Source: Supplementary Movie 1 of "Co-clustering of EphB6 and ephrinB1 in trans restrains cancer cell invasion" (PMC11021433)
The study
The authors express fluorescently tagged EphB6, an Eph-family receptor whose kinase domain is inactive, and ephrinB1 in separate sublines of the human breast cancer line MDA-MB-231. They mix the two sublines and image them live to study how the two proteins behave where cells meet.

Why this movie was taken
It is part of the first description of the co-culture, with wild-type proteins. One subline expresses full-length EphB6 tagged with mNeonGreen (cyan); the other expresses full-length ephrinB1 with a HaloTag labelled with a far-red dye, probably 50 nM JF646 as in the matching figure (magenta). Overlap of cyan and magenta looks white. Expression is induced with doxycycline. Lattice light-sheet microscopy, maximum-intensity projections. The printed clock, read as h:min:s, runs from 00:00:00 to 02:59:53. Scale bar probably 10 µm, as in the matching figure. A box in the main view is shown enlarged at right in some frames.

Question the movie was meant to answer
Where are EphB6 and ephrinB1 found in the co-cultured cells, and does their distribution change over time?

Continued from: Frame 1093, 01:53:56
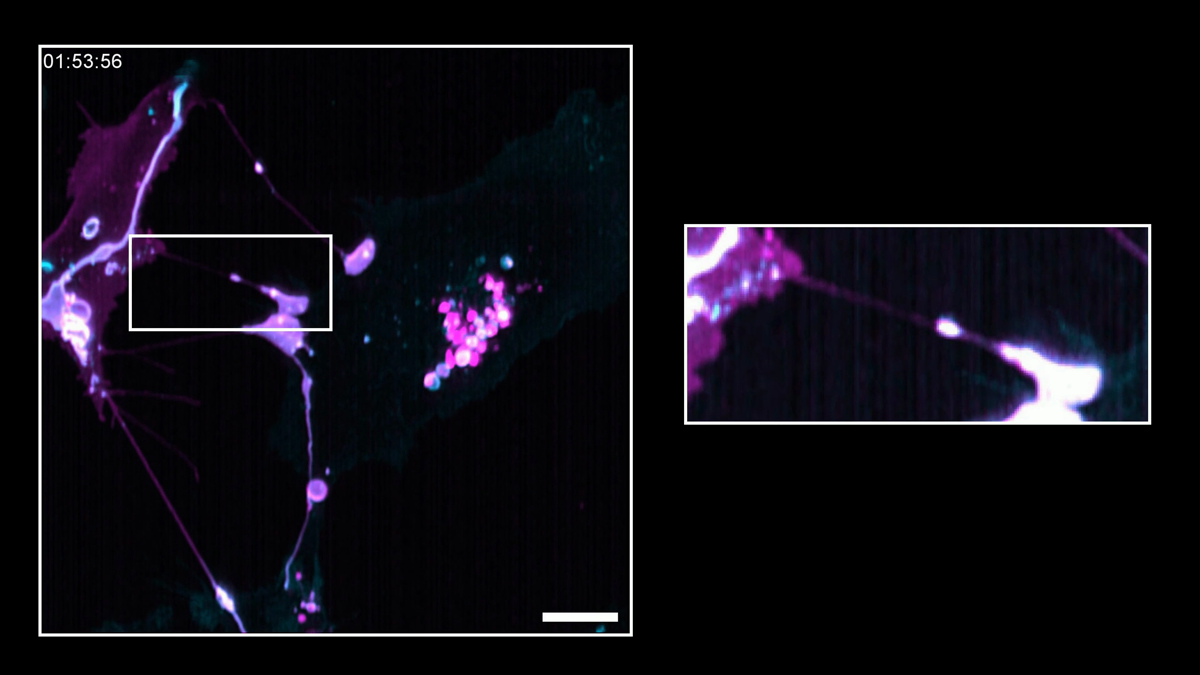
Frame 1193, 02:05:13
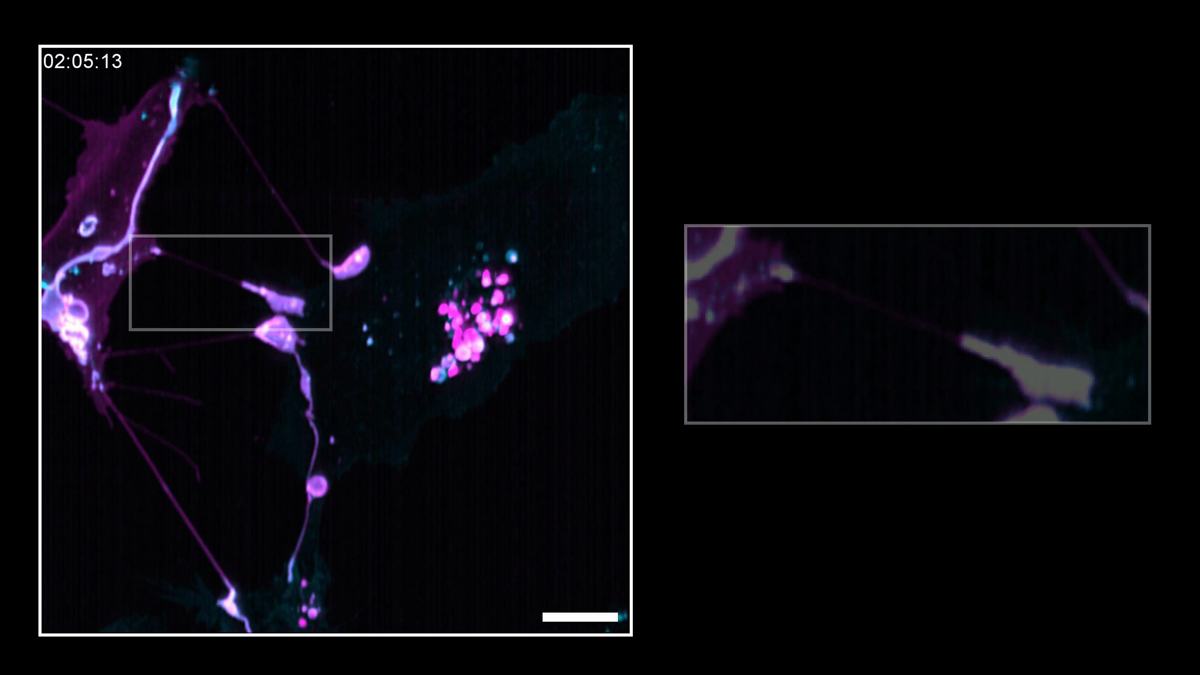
The ephrinB1 cell pulls in two more parcels of EphB6-ephrinB1 complex, so retrieval along the tethers clearly repeats. On the second tether, the double-positive packet near the bulb covers about 11 µm in 11 minutes, slowing slightly as it reaches the cell edge. Its pace again fits actin retrograde flow. The upper tether's packet moves at about 2.5 to 3 µm/min and reaches the tether base by about 01:58, where an EphB6-positive spot remains; flow or tension may differ between threads, or myosin motors may help. Neither entry is resolved, so these parcels are delivered but not proven internalised.

The second bulb separates from the lower one at about 02:00 and stretches into a spindle aimed along its tether, so the two had only been in contact, not fused. A faint double-positive spot then appears ahead of its tip, perhaps the next parcel forming. The vesicle store in the EphB6 cell barely moves, and no bulb visibly feeds it.

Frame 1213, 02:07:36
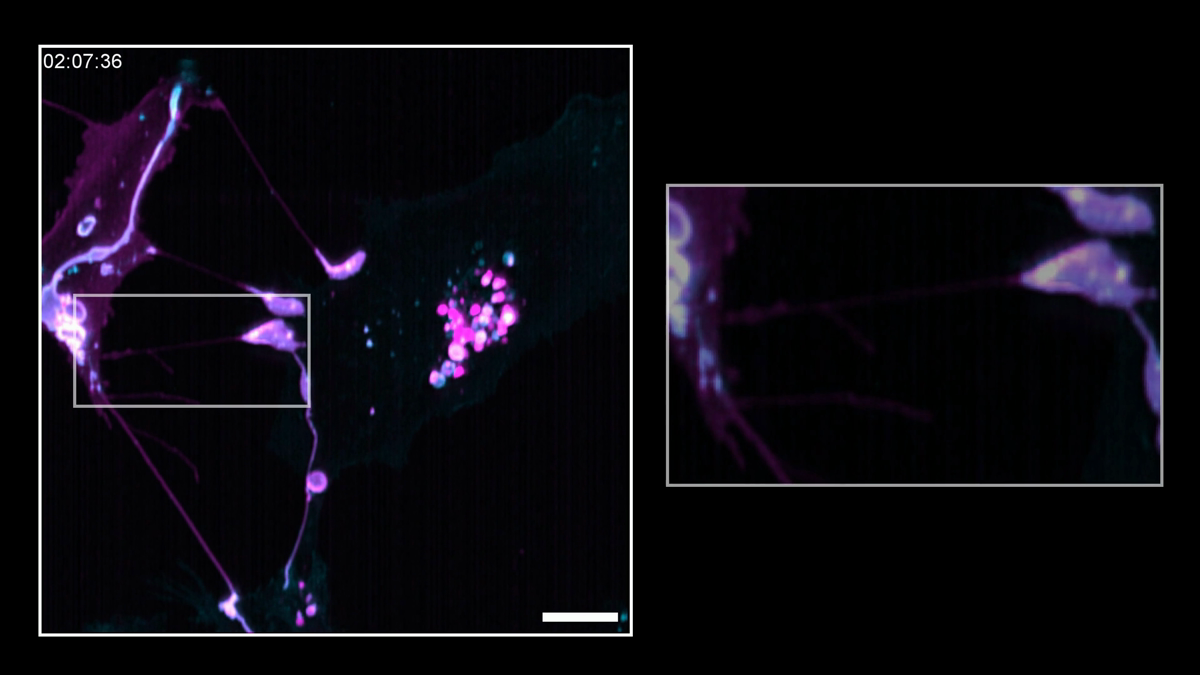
The third tether is intact: its mainly ephrinB1-positive thread runs from the lower bulb to the ephrinB1 cell. Shorter ephrinB1-positive threads beside it branch or end without a visible partner, so they are probably retraction fibres or protrusions of the ephrinB1 cell, perhaps held by the substrate.

Two bulbs deform along their tethers. The lower one sharpens into a cone whose tip advances 1 to 2 µm toward the ephrinB1 cell, and the upper one bends into a crescent as its complex extends about 2 µm onto the thread. Tension or actin flow is probably drawing trans-bound complex outward, perhaps before another parcel detaches, but none does. Both proteins are concentrated in bright patches within the lower bulb, consistent with higher-order clusters or folded membrane.

In the EphB6 cell, one small double-positive body can be followed from view to view as it leaves the side of the rear strand at about 02:06 and moves about 6 µm toward the store. This is direct rear-to-store transport of both proteins, although the body's own origin at the strand is not seen.

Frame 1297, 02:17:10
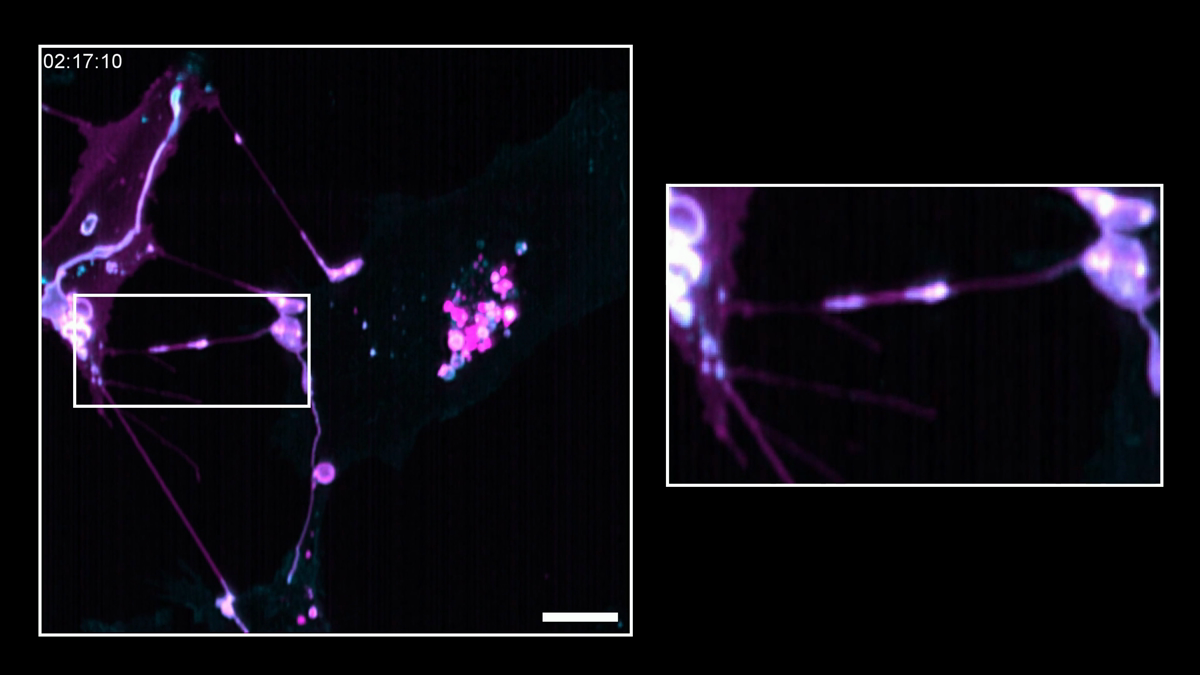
The third tether now shows a parcel being made, completing what the cone had begun. The ephrinB1 cell draws a tongue of EphB6-ephrinB1 complex out of the lower bulb at about 1.1 µm/min. The tongue splits into two double-positive packets, and a neck behind them thins at about 02:12 to 02:14 to a faint thread. The bulb then rounds up and the packets speed to about 1.7 µm/min, having covered some 12 µm in all but not yet reached the cell. This slow-then-fast pattern suggests that actin retrograde flow pulls against cohesion or EphB6-cell anchorage, until the complex tears free. Myosin contraction could also contribute.

The upper tether releases its own packet, clear of the bulb by about 02:10. It moves about 13 µm toward the ephrinB1 cell, reaching about 2.5 µm/min after passing the bend. Release therefore occurs on separate tethers at once.

The small double-positive body travelling from the rear strand comes within about 3 µm of the store at 02:09 and is then no longer distinct, so it has probably joined it. No large bulb feeds the store.

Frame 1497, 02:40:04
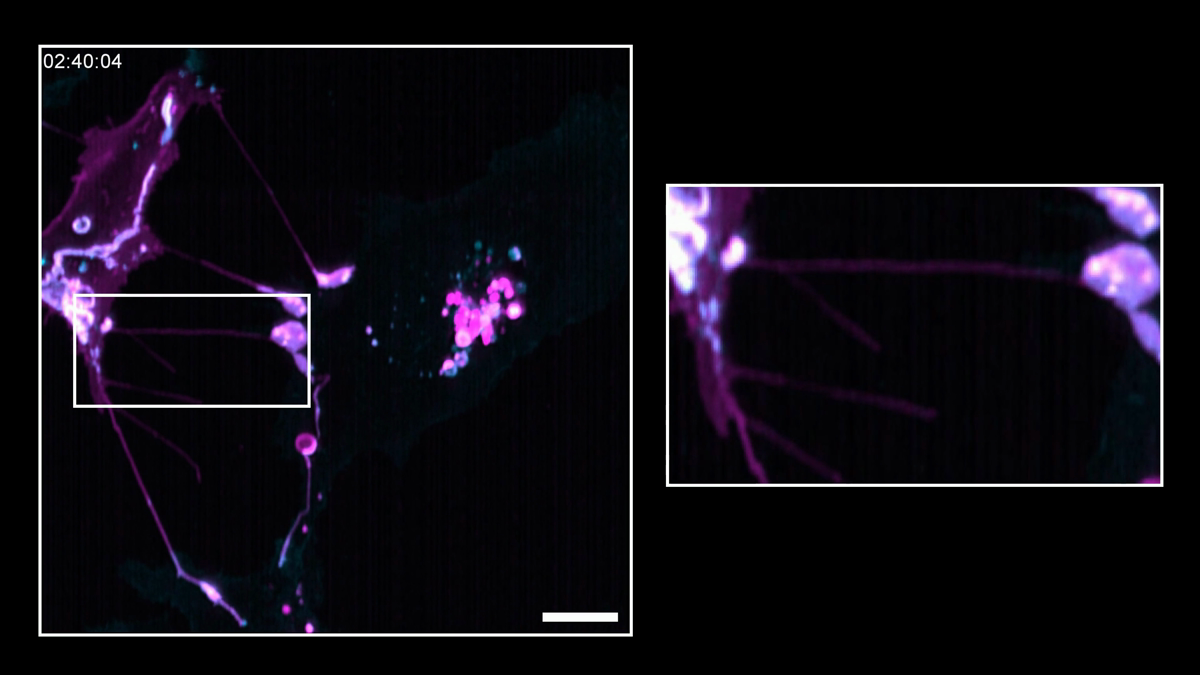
The ephrinB1 cell finishes pulling in the third tether's parcel, but delivery does not lead to prompt uptake. The two double-positive packets slow from about 1.5 to 0.5 µm/min as they near the cell and fold together into one compact body by about 02:32. That body stays at the tether's base for at least 8 minutes. Probably actin flow carries the complex this far, and a slower step, such as engulfment or scission, then limits its entry. The upper tether's packet is gone from the thread by 02:20:56, presumably delivered.

The lower bulb sharpens into a cone again by 02:28, but it rounds up by 02:40 without releasing a parcel. Cohesion or anchorage in the EphB6 cell probably won this time.

The large round bulb further down the strand loses its even mix of proteins between 02:36 and 02:38. EphB6 withdraws into a crescent on one side, where ephrinB1 is also densest, while the rest of the sphere keeps mainly ephrinB1. Such fast sorting looks more like bound complex separating from unbound ephrinB1, or partial membrane rupture or scission, than slow degradation. The strand above it kinks and sprouts an ephrinB1-rich side loop, suggesting lost tension or anchorage. The long strand over the ephrinB1 cell also develops a gap, consistent with fission or thinning. The lower EphB6 cell spreads back toward the ephrinB1 cell, bending its tether.

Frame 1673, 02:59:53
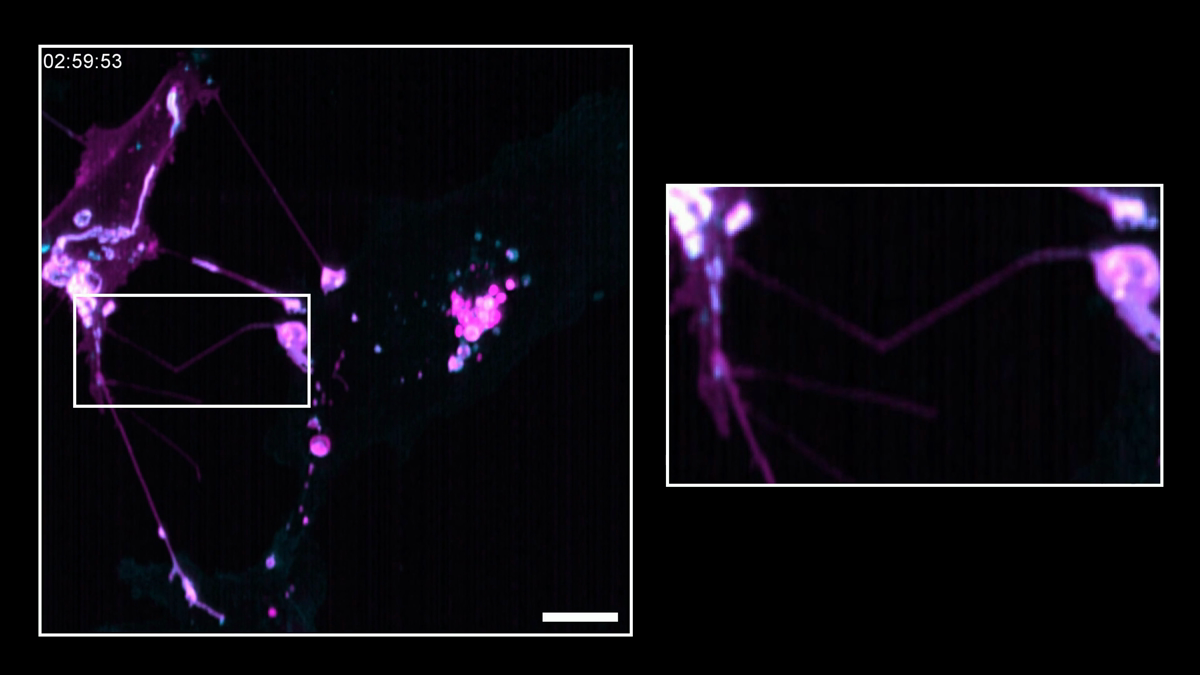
The tether network is now remodelling under tension. The third tether's membrane and a neighbouring fibre share a junction that slides outward by about 02:46, pulling the tether into a V at the fibre's tip. The tether straightens again at about 02:52 to 02:53 and at 02:54 to 02:56, with the fibre as its stem, and bends back into a V after each. The fixed tip shows that this fibre is probably substrate-anchored. Fluid membrane tubes that merge and slide to shorten their total length would explain this, with changing tension shifting the balance.

Retrieval continues on the second tether. An ephrinB1-rich bead reaches the ephrinB1 cell by about 02:57, and an elongated double-positive packet follows, moving about 8 µm in 8 minutes and ending about 13 µm from its bulb. A spot also appears along the lower EphB6 cell's tether. The body delivered earlier remains at the ephrinB1 cell's edge, supporting slow uptake.

Below the bulbs, the strand parts from the large round bulb by about 02:43 and breaks into beads, consistent with tube pearling and fission. Its ephrinB1-rich side loop also breaks, leaving a kinked piece a few micrometres long lying free over the EphB6 cell by 02:57. Fission of contact tubules could thus leave ephrinB1 membrane with the EphB6 cell, although enclosure is not shown. The store persists, without visible delivery from a bulb.

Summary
EphB6 and ephrinB1 sit on different cells, bind in trans and hold the membranes together, so separating cells must stretch, tear or engulf the joined membrane. At 00:00:00 both proteins are already concentrated in shared strands and bulbs, and each cell holds bodies containing its partner's protein. Over the first hour the EphB6 cell crawls away. Complex gathers in bulbs at its rear, while the exposed tethers become mainly ephrinB1-positive, probably because the ephrinB1 cell supplies their membrane. From about 01:12 traction and resistance nearly balance, and none of the four tethers clearly breaks.

Double-positive parcels travel toward the ephrinB1 cell from about 00:44 and again and again on all four tethers, usually at 0.8–3 µm/min, which suggests actin retrograde flow, perhaps with myosin. The third tether forms one from its bulb between 02:05 and 02:17; it reaches the cell edge by about 02:32 and is still there at 02:59:53. Fewer pieces go the other way: one small bulb parts from its tubule at about 01:08 and docks at the EphB6 cell's store by 01:30. By the end, the strand below the bulbs has broken into beads.

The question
The movie answers it in large part. Location is clear: both proteins are diffuse over their own cells but concentrated together in strands, bulbs and tethers (00:00:00, 00:47:09), and both occur in vesicle-like bodies in each cell. Redistribution is also clear: contact strands become bulbs and threads (00:00:00 to 01:31:03), parcels move toward the ephrinB1 cell (00:44–00:57, 01:15–02:32, 02:50–02:59), and a bulb and a small body move from the contact region to or near the EphB6 cell's store (01:08–01:30, 02:06–02:09). Most of the large bulbs, though, stay at the surface contact for three hours. Internalisation is suggested but not proven: projections cannot separate inside from surface, and most of the store predates the movie. EphB6 signal also fades relative to ephrinB1 throughout, probably by bleaching, which may distort apparent EphB6 levels. Without controls, the movie cannot show that binding causes these patterns.

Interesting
1. Parcel retrieval is stepwise: complex is drawn out slowly, speeds up after release, then waits at the cell edge. Release and uptake may be separate limiting steps. The movement is certain, the mechanism less so, but the pace matches actin-driven transport of virus along protrusions (PMC2518865). Label actin in the ephrinB1 cell, inhibit Arp2/3, myosin II or dynamin, and use a surface-quenching dye to time entry.

2. The EphB6 cell's store takes in a bulb but also sends ephrinB1-rich bodies out to the contact and back (00:52–00:55, 01:29–01:50). Bodies near a bulb are therefore not always newly internalised. Confidence in the tracks is fair at one view per 20 s. Photoconvert the store or a bulb, label microtubules and image faster.

3. Membrane tubes and bulbs remodel abruptly: EphB6 collapses into a crescent in a round bulb within about 2 minutes (02:36–02:38), a tether junction slides and refolds (02:42–02:59), and the strand below the bulbs beads and sheds a free piece. Bound complex may demix from free ephrinB1, and fluid tubes may merge, then pearl and split. The shape changes are sure, their cause is not. Use membrane and actin markers, laser cutting and tension probes.

